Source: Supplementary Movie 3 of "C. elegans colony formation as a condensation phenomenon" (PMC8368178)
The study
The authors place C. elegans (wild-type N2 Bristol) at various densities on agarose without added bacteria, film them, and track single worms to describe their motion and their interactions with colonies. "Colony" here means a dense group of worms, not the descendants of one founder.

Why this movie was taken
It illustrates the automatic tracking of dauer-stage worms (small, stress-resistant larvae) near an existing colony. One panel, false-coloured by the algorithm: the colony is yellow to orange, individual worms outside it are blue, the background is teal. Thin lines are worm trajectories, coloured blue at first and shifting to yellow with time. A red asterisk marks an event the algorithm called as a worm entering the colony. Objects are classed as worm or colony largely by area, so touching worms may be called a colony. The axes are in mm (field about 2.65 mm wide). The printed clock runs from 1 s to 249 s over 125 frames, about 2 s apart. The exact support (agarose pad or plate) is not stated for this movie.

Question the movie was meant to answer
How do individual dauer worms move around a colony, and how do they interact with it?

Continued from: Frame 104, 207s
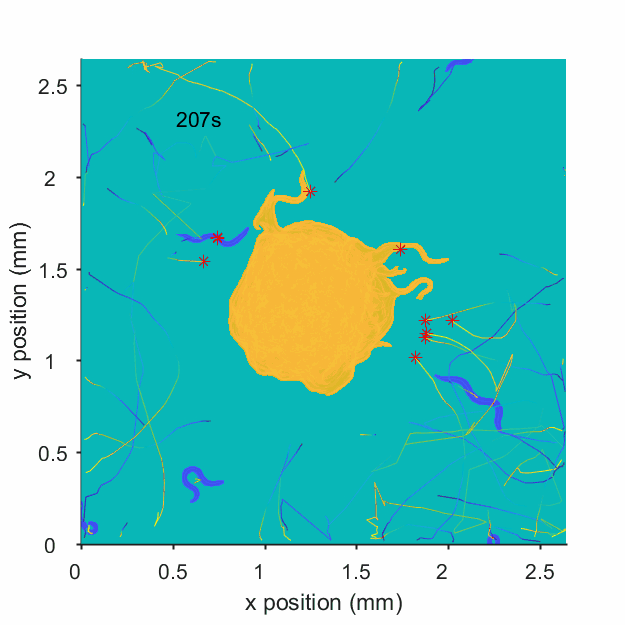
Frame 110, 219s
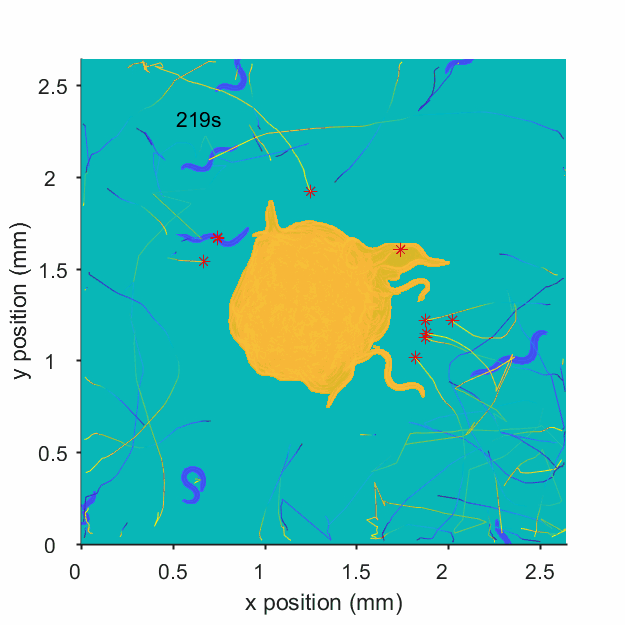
A second dauer is leaving the colony along the stretch of rim that released the last one. It appears as a short tip at 215s, and by 219s extends about 0.4 mm with its trailing end still at the rim, so departure is not complete. Forward thrust is probably working against the water film again.

The earlier leaver does not simply disperse. It crawls outward to 211s, backs up, folds deeply by 215s and unfolds onto an outward course, a clear reversal and deep turn that does not bring it back. Meanwhile, a lone dauer passes about 0.5 mm above the top rim without turning in; its uneven steps, up to 0.6 mm per 2 s, make speeds uncertain.

The long arm at the upper left is gone by 213s, with no freed worm nearby, so that resident probably withdrew. Protruding residents again meet and enclose bare ground. The coiled rester tucks in its free end with no visible neighbour, suggesting spontaneous movement; the former rester stays still.

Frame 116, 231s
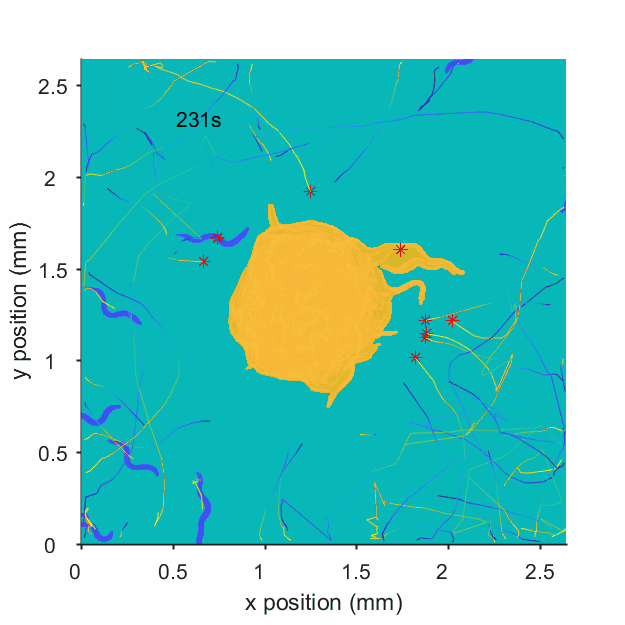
The colony loses the dauer that was leaving at 219s: by 221s its trailing end is free of the rim, and it crawls steadily outward, mostly out of view by 227s. Two departures from the same stretch suggest a locally looser rim or weaker contacts there, though chance is possible. The previous leaver backs up once more by 221s, goes forward again, then steers along the colony's side and exits near 231s. Reversal thus redirects a worm without necessarily bringing it back.

The coiled rester finally unfolds. It tightens by 223s, opens by 225s, then extends slowly toward the field edge with no visible neighbour touching it. The tuck I noted at 219s was probably the start of this spontaneous bout, showing its long stillness was reversible rest.

No new entry is marked. Two worms pass above and leave, while newcomers enter from the former rester's side, the nearest still about 0.5 mm short. On the opposite rim, a short tip emerges by 227s and a protruding resident stretches outward.

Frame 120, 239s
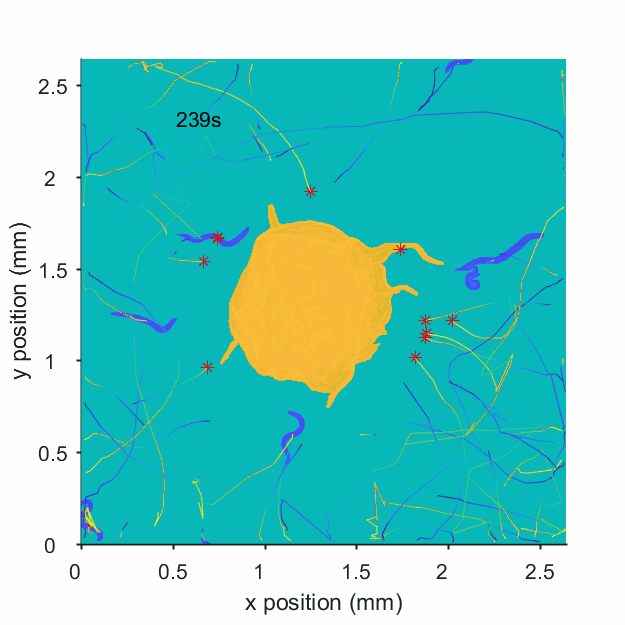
The colony gains one dauer and releases what is probably a pair. The recruit crawls from the former rester's side at 0.1 to 0.2 mm/s, bends near the rim at 235s and touches it by 237s. By 239s only about 0.15 mm of it protrudes, so the entry mark is genuine.

Across the rim, the lower protruding worm's inner end clears the mass by 233s but stays linked to the neighbouring arm until it comes free at 239s. The freed object is one full-length body with a coil at its rear, probably two dauers. They advance only about 0.06 mm/s, perhaps because film adhesion makes one drag on the other. This supports the earlier two-worm reading of a strand here; their "single" label reflects small area.

Below, a passing dauer overlaps the unfolding rester by 235s, yet they separate: the rester slips almost out of view, while the passer turns inward and is about 0.15 mm from the rim. The former rester stays still.

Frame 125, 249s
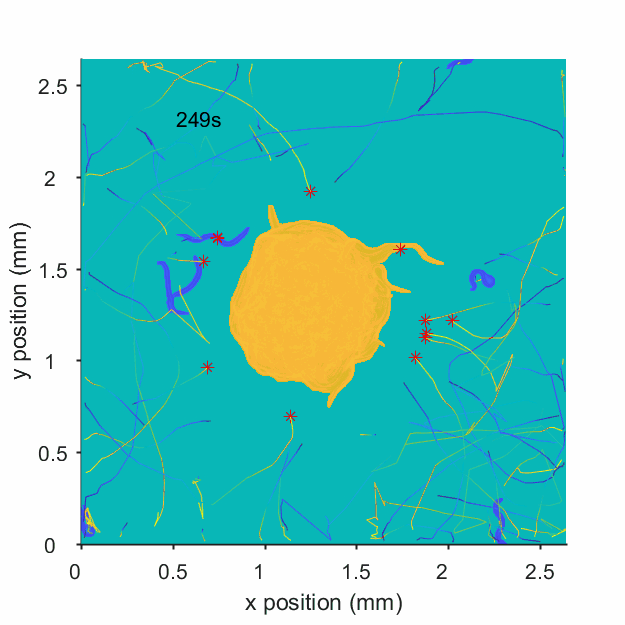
The colony gains one dauer outright and probably loses another within seconds, so joining and leaving continue in parallel to the end. The worm that had turned inward below reaches the rim by 241s, leaves only a short tip by 243s and is absorbed by 245s, making the entry mark genuine.

The recruit from 239s disappears into its rim by 241s. A hooked end emerges there at 245s and is gone by 247s, when a second worm lies across the newcomer outside. It probably crawled out and met the newcomer, covering about 0.4 mm in 2 s. Its visible area looks smaller than the recruit's, which leans toward a resident, but overlap leaves this open. The two remain in contact.

Across the rim, the pair has come apart by 241s, which confirms they were two dauers: the straight worm crawls off and is nearly out of view by 247s, while the coil bends and re-loops with little progress. Another dauer crosses below without turning in, and the former rester stays still. The colony thus persists while individual members exchange at its edge.

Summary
Dauers crawl over a wet surface by passing bending waves along the body, and change course by smooth steering, reversals or deep bends. An established, tightly packed colony, just over 0.9 mm across, persists throughout while worms exchange at its edge. Its compact core shrinks slowly, from about 0.71 mm² at 25s to 0.63 mm² by 165s, partly where a rim loop opens, although few worms leave in that time; residents probably pack closer or overlap more. A worm leaves the top rim by 13s, and recruits follow at 33-41s and, probably, 67-75s. From 75s to 139s no clear gain or loss occurs, although residents repeatedly extend and withdraw short ends. One worm leaves at 163-165s, then five join between 171s and 191s, while one probably leaves at 175s as a crawler takes its place. Departures follow at 205s and 221s, two worms linked together come free at 239s, and two more recruits enter between 237s and 245s. A last worm probably exits by 247s. About nine entries and eight exits thus nearly balance. Active thrust probably works both with and against adhesion from the water film and neighbours. Other dauers remain still for minutes, so roaming and resting coexist beside the same colony.

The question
The movie answers this partly. Lone dauers alternate straight runs, arcs, reversals, deep turns and rest. Those meeting the colony may join, touch and leave, or turn away before contact. Joining is clearest at 33-41s, 171-191s and 237-245s, and leaving at 11-13s, 163-165s, 203-205s and 219-221s. Brief contact without joining occurs at 141-145s, and smooth passage about 0.2 mm from the rim at 111-113s. Membership of the colony is exchanged, but no single worm is followed both in and out: the leavers at 205s and 221s are clearly larger than the worms that had just joined there. Residence times therefore cannot be measured. Attraction cannot be separated from chance encounters. Entry marks should not be counted directly: those at 47s, 141s and 169s record contact or a labelling change, the motionless former rester is marked again when its label flickers, and the probable entry at 175s on the lower rim has no mark.

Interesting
First, roughly half of the entries and exits fall on the rim facing away from the former rester, mostly between 171s and 239s. That rim might be looser or emit a stronger cue, but many worms also crawl there. Confidence is low; rim crossings per encounter could be compared around many colonies, with rotated plates.

Second, rest looks reversible without visible contact. The coiled dauer stays largely in place until about 219s, then unfolds and moves away, whereas the former rester holds its posture to the end. In other work, dauers without food spent a median of about 90% of the time asleep, and this needed the sleep-active neuron RIS (PMC6264389), so these pauses may be regulated sleep. I am fairly confident of the behaviour, but not its cause here; calcium imaging of RIS beside a colony could test it.

Third, residents repeatedly probe outward and withdraw, and one passes from one protruding neighbour to another at 173-181s, while nearby worms stay still. This could be environmental sampling or mechanical jostling; confidence in its function is low. Sparse fluorescent labelling would show whether the same worms probe and then leave, and changing oxygen, carbon dioxide or film thickness would separate sensory from physical causes.

